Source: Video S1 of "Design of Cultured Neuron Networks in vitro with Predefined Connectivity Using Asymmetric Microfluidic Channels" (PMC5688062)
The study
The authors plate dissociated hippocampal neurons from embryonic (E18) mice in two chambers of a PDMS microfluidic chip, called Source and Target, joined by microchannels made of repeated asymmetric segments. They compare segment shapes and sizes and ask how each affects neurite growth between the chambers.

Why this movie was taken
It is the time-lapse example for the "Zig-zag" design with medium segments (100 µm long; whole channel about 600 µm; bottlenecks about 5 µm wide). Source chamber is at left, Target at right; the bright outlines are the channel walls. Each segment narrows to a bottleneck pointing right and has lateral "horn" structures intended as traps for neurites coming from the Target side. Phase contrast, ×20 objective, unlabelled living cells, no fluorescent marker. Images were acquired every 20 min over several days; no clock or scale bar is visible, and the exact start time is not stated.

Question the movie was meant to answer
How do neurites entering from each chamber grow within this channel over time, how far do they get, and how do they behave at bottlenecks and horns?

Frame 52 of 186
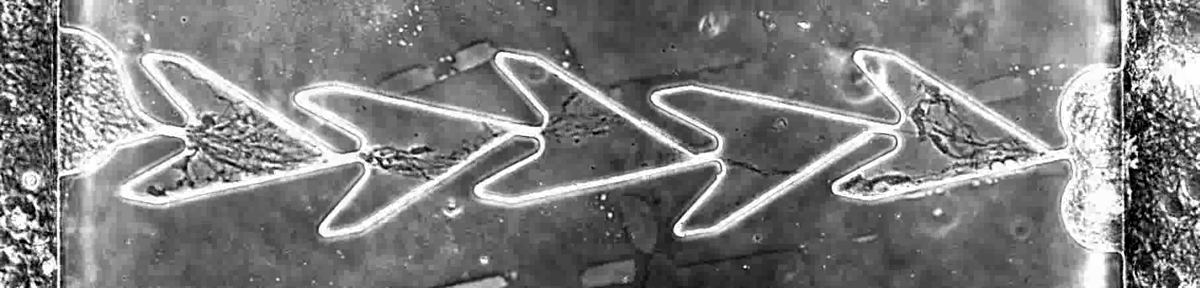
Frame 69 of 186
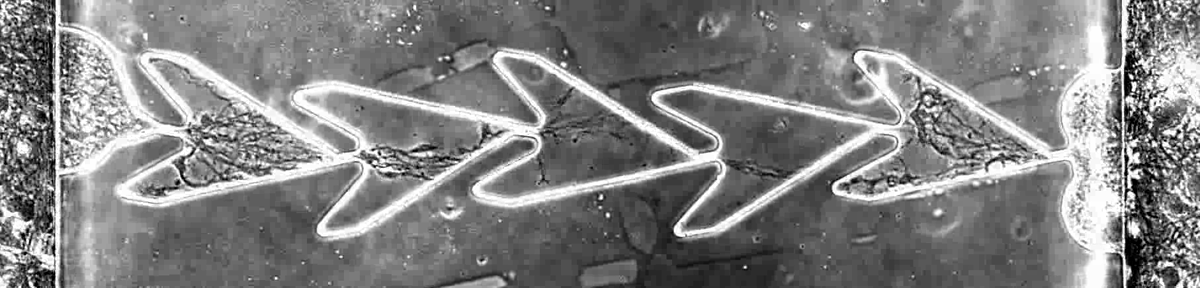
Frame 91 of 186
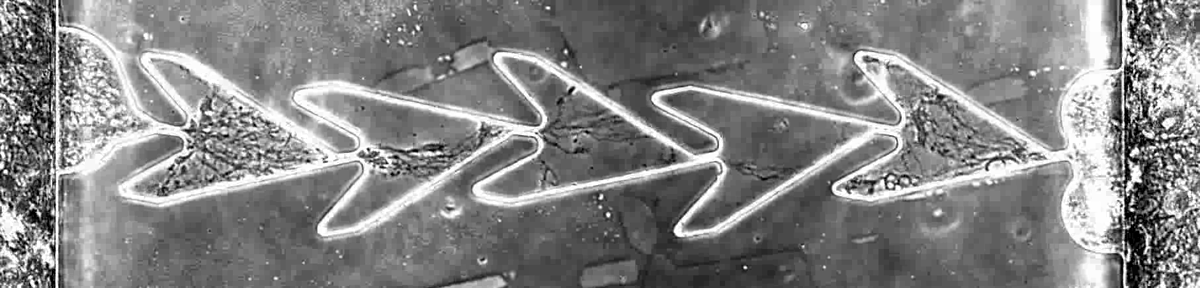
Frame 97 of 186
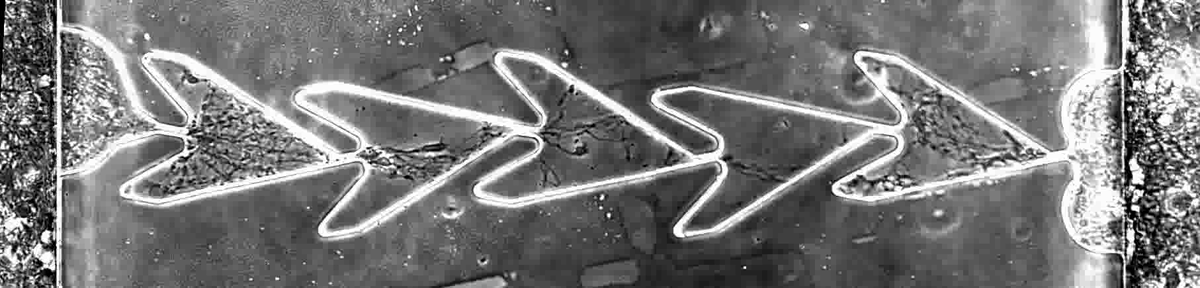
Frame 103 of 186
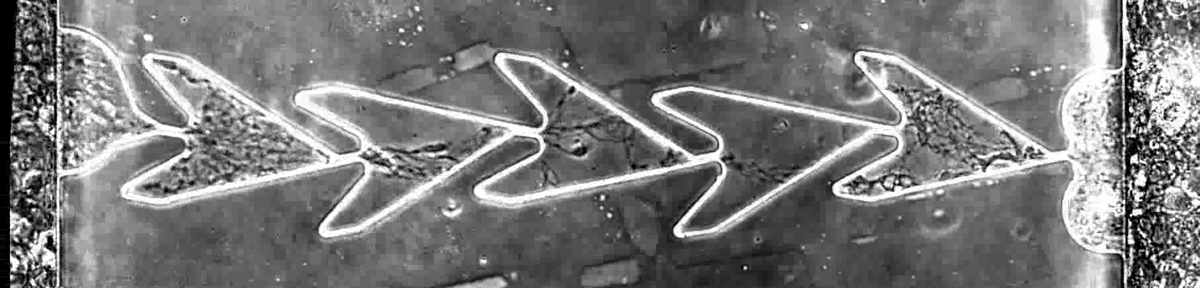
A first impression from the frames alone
Rounded bodies appear, enlarge and partly disappear among trapped Target neurites. Seen: rounded phase-bright profiles arise from about frame 46, multiply in the dead-end horn, and one reaches about 7 µm by frame 143 (earlier note). A large one on the lower wall vanishes between frames 151 and 153 with neurites left in place. Inference: enlarging then collapsing bodies suit vacuoles or swellings, possibly from growth pressed into a dead end. If so, the trap may injure neurites as well as redirect them. Loops lifted from the floor or trapped fluid remain possible.

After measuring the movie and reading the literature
Round clear pockets come and go among neurites
Clear round pockets a few micrometres wide open, merge and close among nerve fibres crowded in narrow channels, but they also form away from the dead-end traps and no fibre damage is seen, so trap injury is unlikely; whether they are gaps between fibres or vacuoles inside them is untested.

What cannot be decided comes first. No movie carries a membrane label, a dye or depth information, and interior brightness did not separate a gap between fibres from a vacuole inside one. What the pockets are is inference; that they exist is not.

Two domes rise on the lower wall near the Target bottleneck at about frame 40-43, become one, and sink to the wall over frames 150-153, leaving fibres lying there. In the lower horn, round bodies are clear from about frame 70. Two merge by 105, that one collapses by 115, and another reaches about 7.8 µm at frames 140-148. Key frames and the jump at 96-97 do not explain this. Dome height was too noisy to use.

The first reader suspected that growth pressed into the dead end injures neurites. Counts speak against a trap effect. With one ring template in equal boxes, bright rounded profiles score in 17 of 38 sampled frames in the Target horn, but in 23 of 38 in a Source bundle leaving a bottleneck, outside any horn, and in 0 of 38 in the Source segment's own horn. Source neurites also peel off their wall into tethered arches. In 2 of 5 other movies something similar is clear: one hole in S3, which has no horns, and one disc in mid-segment in S10. S2 and S5 show only small beads or rings, S4 none convincing. No beading or fragmentation was seen. There is no injury marker and no unconfined control.

My preferred reading is openings between bundles, or between bundle and wall, that round up and close. In S3 an elongated gap becomes a round bright hole within one frame. Tension would explain this, as in axon zippering (PMC5478281), but was not measured. Against it, horn bodies start inside dense material and pack like foam, the S10 disc moves, and segment 3 gives 0 of 38 despite its neurites. Vacuoles remain a serious rival for the horn bodies, about 40%.

The source paper does not report these bodies in the text read. Its Fig. 3B shows this channel with one small unmarked wall bulge; Figs 2 and 5 add nothing. The modest lesson: bright round profiles in such channels should not be read as trap injury without a membrane label or a dye in the medium.

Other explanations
(a) Vacuoles inside neurites or their endings: about 40% for horn bodies, about 20% for wall domes. For: small round start inside dark material, growth, fusion, collapse. Against: the S3 hole begins as a gap; Source arches have visible feet. Not excluded.
(b) Injury from growth pressed into the dead end: about 5%. For: clear bodies in the Target horn (1 horn). Against: 0/38 in the Source segment's horn though neurites reach it; the largest dome is on the wall near the bottleneck; 23/38 in a Source bundle outside any horn; S3 has no horns; no beading or fragmentation seen and the Target segment gets denser. No injury marker and no unconfined control exist, so injury is unsupported rather than disproved.
(c) Gas bubbles or leakage under PDMS: about 5%. For: static specks lie just outside that wall. Against: specks do not change while domes grow, join and sink.
(d) Glial or other flat cells with holes: about 10%, untestable here.
(e) Focus or compression artefact: below 3%.

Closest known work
Nearest opened: PMC5478281 (passages), zippering of mouse olfactory axons: loops between axons persist, open or collapse with axon tension and adhesion. Same: gaps between fibres change and close. Differs: open culture and mostly polygonal loops in the passages read. Left as new: only that bright near-circular pockets and tethered wall arches occur in 5 µm-high channels, in few examples.
PMC5688062, source, opened.
Abstracts only: PMC4699001 (zippering model); PMC11497309 (axons follow PDMS edges; pockets not mentioned); PMC11542918 (giant macropinocytic vacuole in detached non-neuronal cells); PMC8534012 (axonal swellings in degeneration). Searches 34 and 44 found no match; they cover only titles and abstracts of open papers.

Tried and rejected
Dome height from first dark pixel: noise as large as signal. Counting horn bodies before frame 64: false hits. Interior brightness as gap/vacuole test: inconclusive, saturated. Equal-box control: removes horn specificity but also gives 0/38 in segment 3 and the Source horn, against a general crowding effect. Jump at 96->97 as cause: domes predate it. Literature searches for vacuole-like dilations and for rounded pockets in confined bundles: no match.

